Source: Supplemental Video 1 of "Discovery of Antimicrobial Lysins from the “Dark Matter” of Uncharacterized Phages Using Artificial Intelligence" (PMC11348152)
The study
The authors built software, DeepLysin, that searches bacterial (prophage) and phage genomes for candidate lysins, phage enzymes that target cell wall peptidoglycan. Selected candidates were made as recombinant proteins and tested on bacteria in culture and in mice. LLysSA9 is one of these candidates.

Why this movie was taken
It belongs to the in vitro tests of LLysSA9 on Staphylococcus aureus, alongside killing curves and scanning electron microscopy. The bacteria are most likely strain USA300, used for the related figure. It is a single transmitted-light view, apparently the inverted phase contrast microscopy mentioned in the methods; there is no fluorescent marker. The dark round bodies, single or in small groups, are presumably the cocci. The paper's main text does not give the lysin dose, the moment of addition or the frame interval for this movie, and no clock is visible in the frames supplied. The file has 745 frames but only about 163 distinct ones. Scale bar 20 µm.

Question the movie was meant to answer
Does the appearance of S. aureus cells change during exposure to LLysSA9, and if so, how and how soon?

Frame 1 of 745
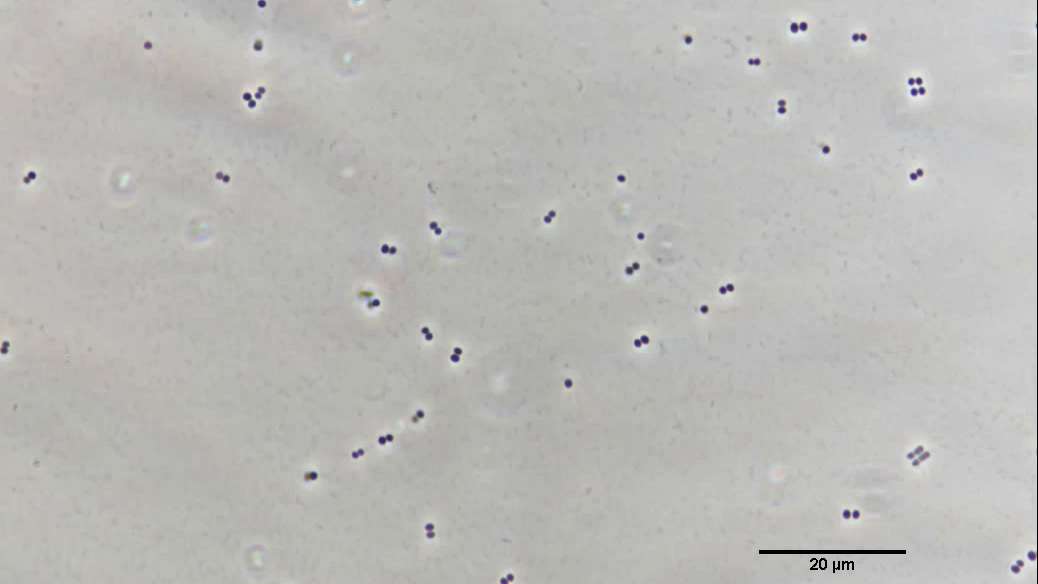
These Staphylococcus aureus cocci, about 0.8–1 µm across, are mostly intact: nearly all are compact and phase-dark, which means they still hold the dense protein- and nucleic-acid-rich cytoplasm that retards light relative to the medium. Most sit in pairs, with a few singles and a group of four at the upper right, as expected of a coccus that divides across its middle and whose daughters stay joined for a while before separating.

Each cell is held together by a thick peptidoglycan wall, glycan strands cross-linked through peptides and, in S. aureus, pentaglycine bridges. The wall resists a turgor taken in other work to be about 2 MPa, some 20 atmospheres (PMC12607732). With no outer membrane, that wall is open to enzymes arriving from outside. LLysSA9 should cut it, and once it yields locally, the membrane would be expected to bulge and burst, spilling cytoplasm and leaving a pale ghost.

The population is not perfectly uniform. Some pairs have one dark and one paler partner, which may already be losing contents or may lie slightly out of focus. The paler group of four near the scale bar differs in shape: two parallel end-to-end pairs of narrow cells, about 0.6–0.7 µm wide and up to about 1.5 µm long. They are probably short rods of another species rather than staphylococci, and being thinner would make them paler without any lysis. Because the time of lysin addition is unknown, this frame cannot be assumed to be an untreated baseline.

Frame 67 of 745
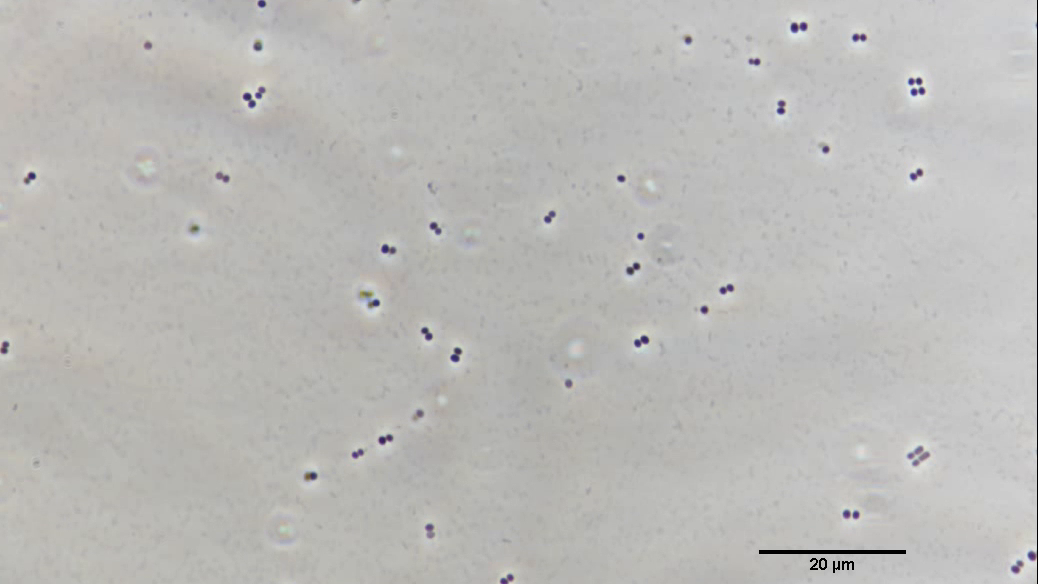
The first cells are probably losing cytoplasm, one at a time. The lower partner of a pair below the scattered lower-left row goes first, clearly paler by about frame 33 while its sister is still dark. A single coccus near the middle of the field then fades from dense to mid-grey, mostly after frame 43. The uppermost pair of that row, which began with one dark and one paler partner, has lost much of its dark member's density too. Immediate neighbours stay dark, so a general focus shift is unlikely, although out-of-focus floating bodies drift close to the last two and could alter contrast slightly.

The fading cells keep their position and a recognisable outline. That suits leakage through a locally breached wall and membrane, with much of the envelope left behind, better than complete disintegration. Staggered loss within a pair makes sense if each daughter already has its own membrane and cytoplasm.

Most cocci remain dense, and the narrow, rod-like group of four near the scale bar is unchanged. LLysSA9 is the likely cause, but no untreated control is shown.

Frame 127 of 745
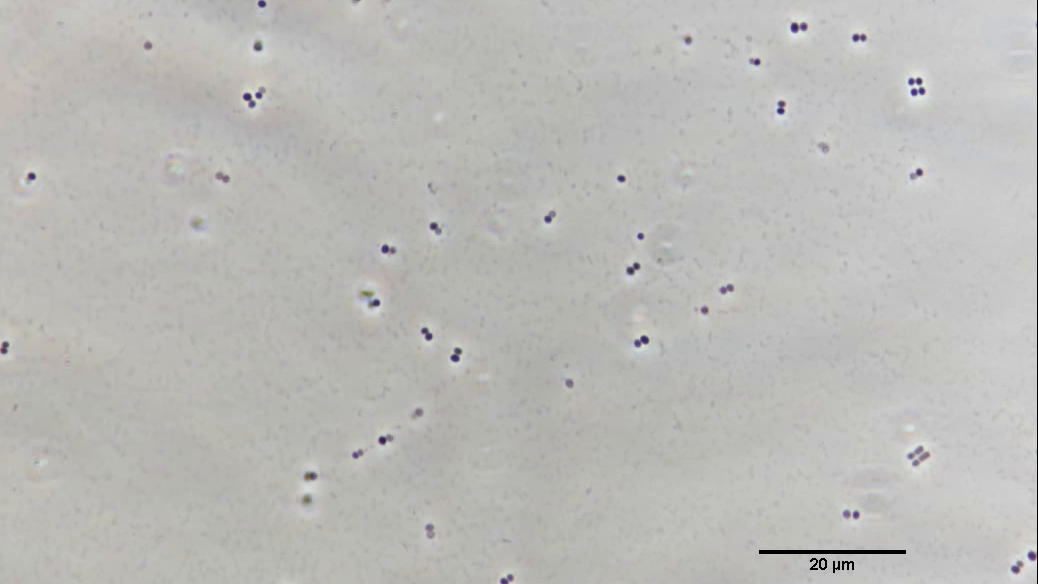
Lysis is probably spreading cell by cell, with individual cocci losing cytoplasm while attached sisters hold theirs. Of 60 cocci in focus from the start, about 54 were still dense at frame 67 and about 40 are now, the steepest fall so far. In a pair above the middle of the field, the upper coccus is dense at frame 87 and grey by 97; its partner stays dark through 127. That contrast argues against a focus change and suggests the sisters are separate compartments, one of whose envelopes failed first. A single coccus at the upper right fades to a faint remnant, and a pair below it now has one pale member.

The pace differs between cells. The upper-right single loses most of its density within about 30 frames, but several others, including one member of the pair above the scale bar, pale gradually over much of the interval. Both fit peptidoglycan cutting that lets turgor open the envelope: a large breach would empty a cell fast, a small one would leak slowly. The cutting and the breach are unseen. Most faded cells remain in place, so some envelope probably persists. Many cocci, including the upper-right tetrad, are still dense.

A blurred body beside the lower-left row is probably a floating cell drifting into focus, not a daughter.

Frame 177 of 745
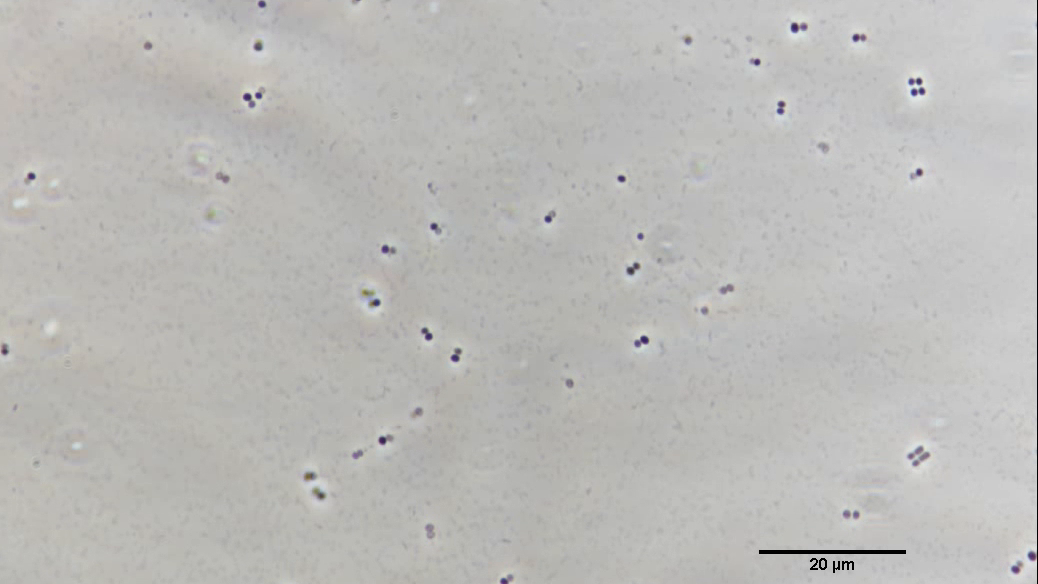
Cytoplasm loss probably continues across the field, with at least nine cocci clearly paler than at frame 127. Right of centre, a single coccus and both members of the pair beside it go on fading to pale grey by 177, while nearby dark pairs hold their density. Both members of the second-lowest pair of the lower-left row and the right member of the pair above the scale bar also pale, and in a small cluster at the upper left one coccus fades beside two that stay black. About 34 of the 60 cocci first in focus are still dense. Most of these losses are gradual, as if contents go on leaking after the first breach.

The faded cocci keep recognisable outlines and none clearly darkens again, as expected if contents escape irreversibly and much of the envelope persists. The upper-right tetrad and many partners of faded cells remain dense, so their walls and membranes have probably not failed. Why some cells resist longer is not visible; wall thickness, division stage or enzyme binding could all differ.

The floating body beside the lower-left row now resolves as a pair while drifting and turning into focus, so this is not division. Bright blurred bodies arriving at the left are probably also out-of-focus floating cells, not lysis products.

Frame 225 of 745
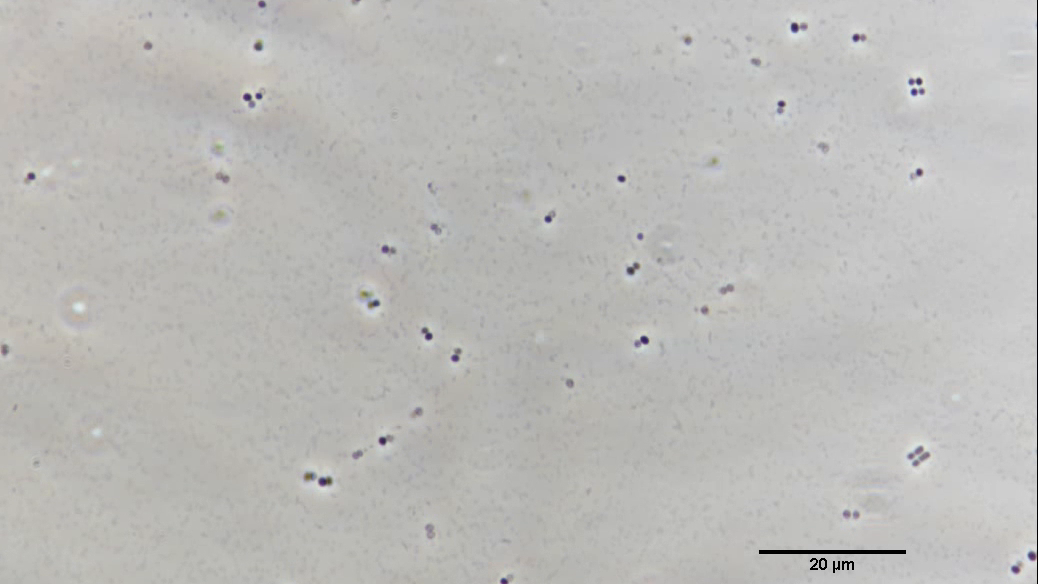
Dense cocci are still probably losing cytoplasm one by one, including sisters of cells that had already faded. In a pair left of centre, the remaining dark member turns pale grey, leaving both partners as ghosts. Near the upper right, a dark coccus with a faint partner holds its density for most of the interval, then is clearly grey by frame 225. In the upright pair between it and the tetrad, the lower member pales while the upper stays dark. Staying attached to a failed sister therefore does not bring immediate lysis, but neither do the survivors appear protected. Separate envelopes probably weaken independently, each giving way when local peptidoglycan cutting passes its limit.

A pair at the left edge and the one above the scale bar also become paler. The upper-right tetrad has begun to fail: its lower-right member is visibly paler, while the other three and several central cocci remain dense. About 26 of the 60 cocci first in focus are still dense, so the response is incomplete.

The floating pair at the lower left swings round to lie end to end with its neighbour and comes into sharper focus. This four-cell row is an encounter, not division, and its darkening is not recovery.

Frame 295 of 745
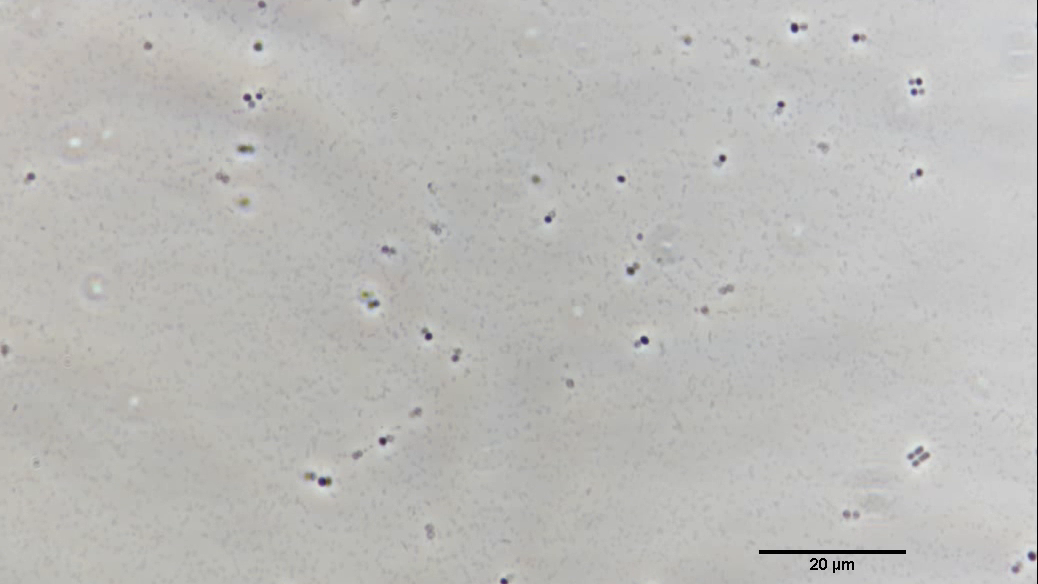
Cytoplasm loss probably continues in scattered cocci while their neighbours hold. In two pairs left of centre, the denser partner becomes greyer by frame 295, leaving both members pale. A small single coccus right of centre also fades. In one upper-right pair, only the already weaker lower partner pales further, while the upper stays dense. The upper-right tetrad is now split: its upper-left and lower-right members are pale, and the other two are dark. Four touching cells bathed in the same medium therefore differ in when they fail, which points to something in each cell or its wall rather than to local lysin supply. About 17 of the 60 cocci first in focus still look dense, so the response remains uneven well after the first losses.

Dense cells also arrive in the focal plane: a blurred floating body near the upper right resolves into a dark coccus with a pale partner, and another at the left sharpens into a pair by frame 295. These are settling cells, not ghosts regaining contents or new daughters. They show that some suspended cocci are still dense, so counting dark cells in this field would understate the losses among those first in view.

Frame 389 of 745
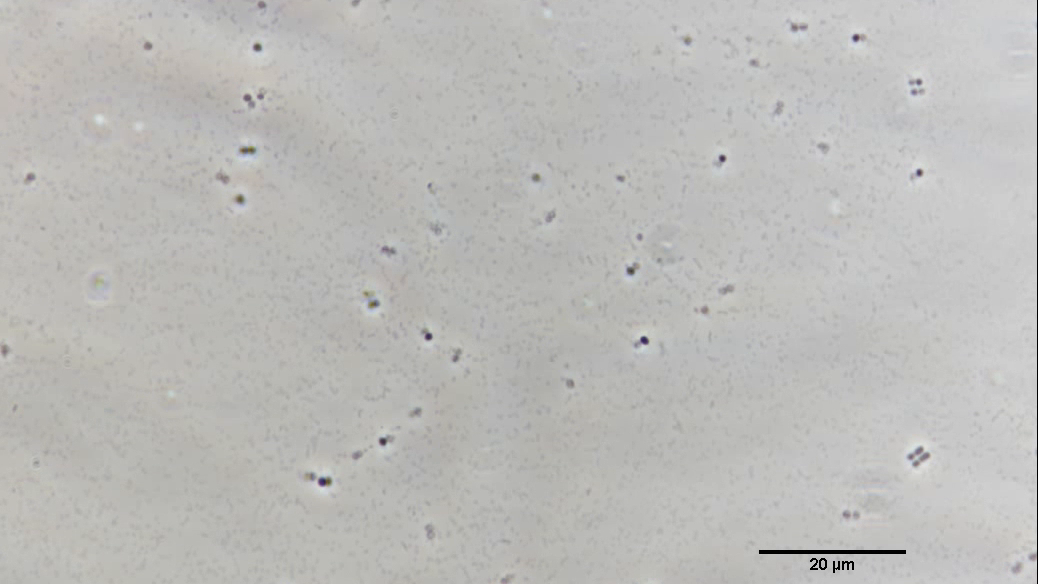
Long-resistant cocci are probably now breaching in turn, some abruptly and some slowly. In the upper-right pair whose upper member had outlasted its partner, that survivor stays dense to frame 342 and is pale by 358. The dark member of a pair near the middle fades in the same step. A nearby single coccus follows by 373. For these cells, holding density for hundreds of frames and then losing most of it within about 16 suggests that hidden wall weakening ends in sudden failure under turgor. Others leak: the dark member of the topmost right-hand pair fades progressively from about frame 345, and the remaining tetrad members pale gradually, leaving one clearly darker than the rest at 389. A wide tear or a small hole in the envelope could give the two courses. Dense cells at the lower and lower-right edges also fade.

The remnants stay in place, but some pairs, such as the one near the middle, are no longer two round bodies but ragged smudges. Their envelopes have probably collapsed or partly broken up. Only about 9 of the 60 cocci first in focus still look dense, several of them right of centre.

At the left, a body below the floating pair darkens as it comes into focus; it is probably a settling intact cell, not a recovering one.

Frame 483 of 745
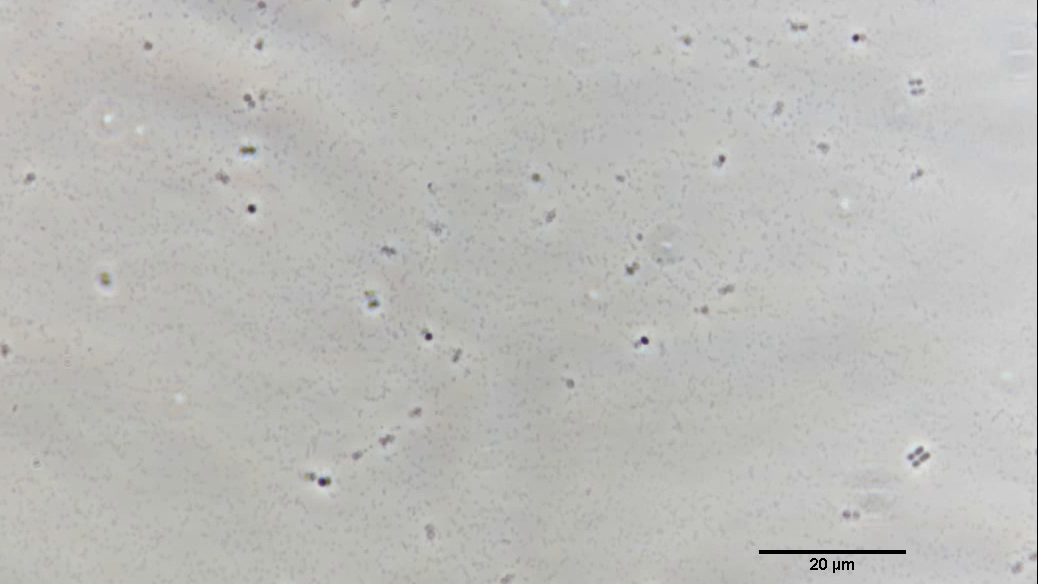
More of the long-resistant cocci are probably breaching, again one by one. In the lower-left row, the dark member of one pair holds until frame 405 and is grey by 420, while the dense cell further down the row stays dark. The dense member of the pair below the upper-right tetrad fades between 420 and 436. A top-left coccus and the dark member of a pair right of centre follow, mostly late in the interval. The last darker member of the upper-right tetrad also pales, so all four are now ghosts; membership of the group spread their failures out but saved none.

The dark coccus that had settled near the upper right starts to pale late in the interval, so cells arriving from suspension fail too. Newly emptied pairs stay in place, but several, including those in the lower-left row and right of centre, become irregular instead of round. Part of the envelope probably remains, but collapsed or broken.

Several cocci, including another right of centre, remain dense, so killing cannot be called complete.

The drifting coccus at the left darkens, pales and darkens again, showing movement through focus rather than leakage and recovery. A floating pair nearby also comes into clearer focus; neither is evidence of regrowth.

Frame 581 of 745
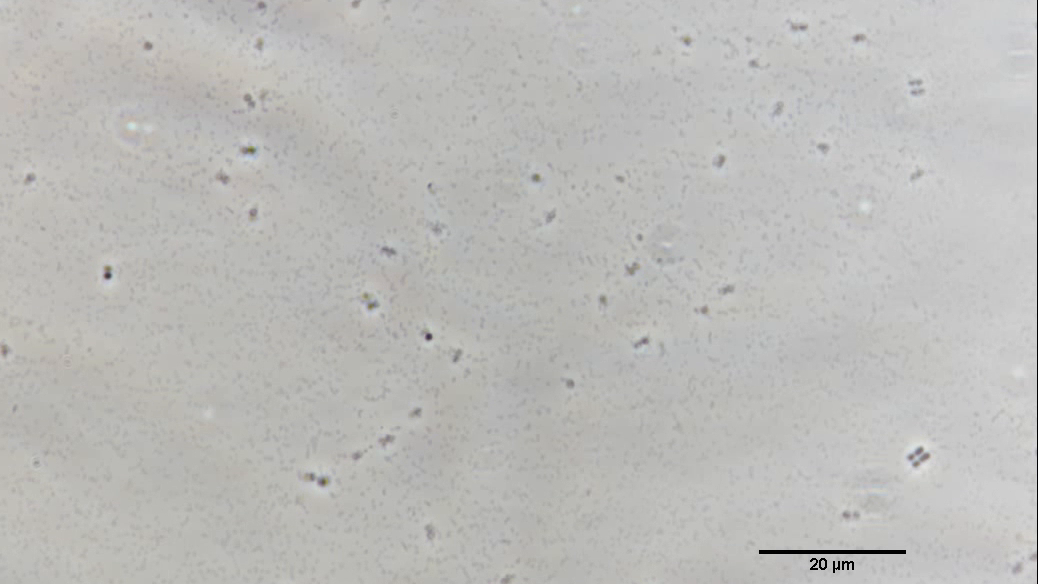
More of the last dense cocci are probably breaching, leaving few dark cells among those long in focus. The upper-right pair keeps its dark member through frame 548, then turns grey by 565. The dense coccus right of centre, attached to a pale sister, loses its density in steps between 516 and 565, and the dark partner in the pair between them is also grey by 532. The dense cell in the lower-left row fades late. Long resistance therefore mostly delays failure, as expected if wall cutting accumulates at different rates. One coccus near the middle still looks dense.

The drifting coccus at the left goes from black to grey between 499 and 516 and stays grey. Breach is likely, but it shifts and now looks two-lobed, so a tipping pair could contribute.

Nearby, a floating pair settles into focus, mostly dense. Right of centre, another arriving body already looks pale, so suspended cells may be lysing too, although incomplete focus could mimic this.

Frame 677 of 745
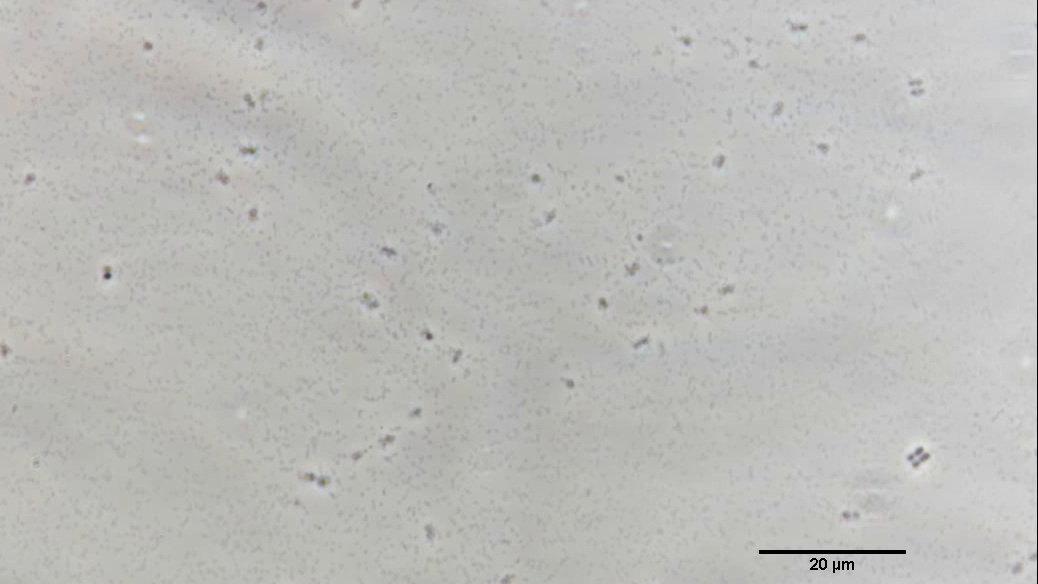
The last dense cocci are probably breaching, including cells that settled into view late. The one coccus near the middle that still looked dense stays almost black to about frame 657, then loses roughly a quarter of its density by 677: the breach is recent and the cell has not emptied yet. At the upper left, a settled pair that still had dense material pales mainly between frames 613 and 645. The remaining dark parts of a pair left of centre and of the lower-left row also fade, less sharply. These late failures are slower than the sudden ones seen earlier, which suggests small leaks.

In the settled pair at the far left, the upper coccus pales a little further while the lower stays dark, again as expected if sisters fail separately; slight tilting could exaggerate the difference. That lower cell is now the clearest intact survivor.

The body settling right of centre darkens slightly as it sharpens, which is focus, not recovery. The rod-like group of four near the scale bar barely changes, so the paling of the cocci is not a fault of focus or lighting. Most ghosts keep their places; some singles stay round, while many former pairs are ragged remnants.

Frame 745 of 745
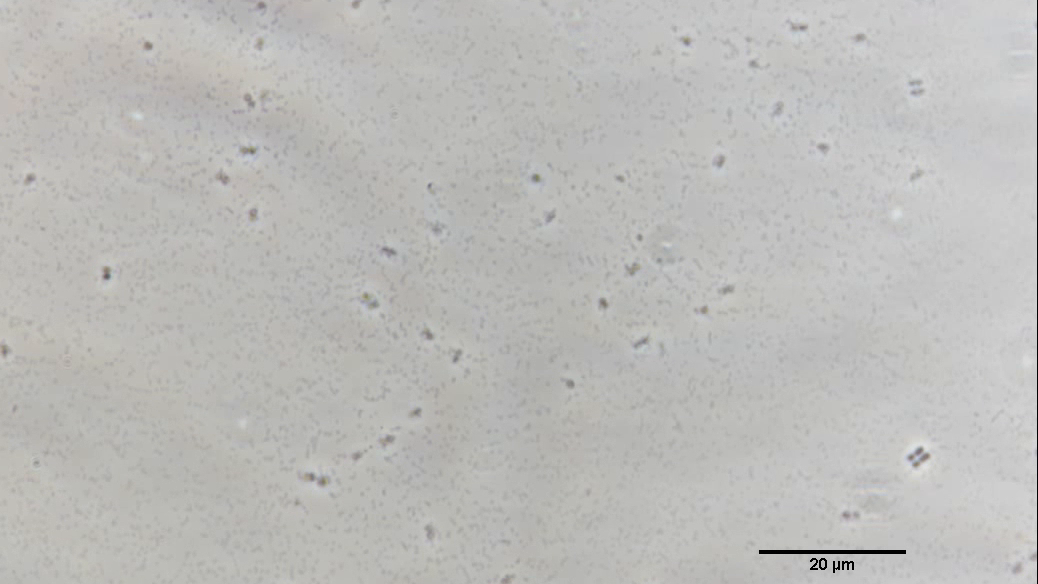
Cytoplasm loss has nearly run its course, with few dense cocci left to fail. The coccus near the middle that began to pale just before this interval goes on losing density and ends about as pale as the older ghosts, having taken nearly 90 frames to empty. In the settled pair at the far left, the lower coccus, the last clearly intact one, loses about a quarter of its density from around frame 690 on. It remains darker than its sister, which stays pale without recovering. The lower cell is therefore probably starting to leak slowly.

Most ghosts keep their places, so some envelope material persists once turgor is gone, although many former pairs are ragged rather than round. The narrow, rod-like group of four near the scale bar is unchanged and is now among the darkest bodies in the field. If these are another species whose wall the lysin does not cut, they act as an accidental comparison; they could also be cells already dead at the start.

Overall, cells change individually and asynchronously, as expected for enzymatic wall cutting. Without an untreated control, addition time or frame interval, neither lysin's causal role nor speed in minutes can be established here.

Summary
*S. aureus* cocci hold dense cytoplasm under high turgor inside a cross-linked peptidoglycan wall. A lysin reaching that wall from outside should cut it until the envelope fails and the contents escape; the cutting itself is not visible here. At frame 1 nearly all of 60 traceable cocci are phase-dark and probably intact. The first clear loss, one member of a pair below the lower-left row, comes by about frame 33. About 40 cocci are still dense at frame 127, 26 at 225, 17 at 295, 9 at 389 and 3 at 483. The upper-right tetrad fails member by member: one is paling by 225, two are pale by 295 and all four by 483. A few cells lose most of their density within about 16 frames, but most fade over 70–200. A central coccus holds until about frame 657 and is as pale as the rest only near the end. At frame 745 nearly all cocci are grey. Most keep their places, so part of the envelope probably persists, but many former pairs are ragged rather than round. The rod-like group of four near the scale bar never fades. No division or clear recovery is visible.

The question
Partly answered. The cells' appearance clearly changes: cocci go from dense and phase-dark to pale, often ragged remnants, most simply read as loss of cytoplasm through a failed envelope. Frames 1, 127, 295, 483 and 745 show the progression. Losses begin by about frame 33, reach half of the cocci near frame 200, and are nearly complete among cells first in focus by frame 581. Neighbours that stay dark while others fade, and an unchanging group of rod-like cells, argue against a global focus or lighting change. "How soon" can be given only in frames, because the frame interval and the moment of lysin addition are unknown and many frames are duplicates; the steps within the fastest losses are not resolved. Without an untreated control, attributing the change to LLysSA9 is likely but not shown. Paling alone does not prove death.

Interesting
1. Attached sisters often fade far apart in time, and cells differ in pace, some emptying almost at once and others leaking slowly. Each may have a separate failure threshold and breach size, perhaps set by wall age, septum maturity or lysin binding. The asynchrony and the range of pace are well supported; their cause is a guess. Fluorescent lysin, a wall-age label and a membrane-integrity dye in time-lapse would test it.

2. The group of four near the scale bar consists of narrow cells, about 0.6–0.7 µm wide and up to 1.5 µm long, in two end-to-end pairs, and keeps its density throughout. It is probably a contaminating rod-shaped species whose wall LLysSA9 does not cut, which would hint at specificity; cells already dead at the start are also possible. The shape and constancy are clear, the identity is not. Culture or sequencing of the sample, a viability dye and a deliberate mixture with a second species would distinguish these.

3. Fine specks in the background become about two to four times more numerous between frames 1 and 581, then level off, as cocci fade. The largest rise measured is in an area with few cocci, so they are not simply debris lying round each ghost. They could be released material that spreads and settles, aggregated lysin or particles from the medium. The increase is fairly clear; its origin is uncertain. Lysin-only and cells-only controls, with DNA and membrane stains, would identify it.

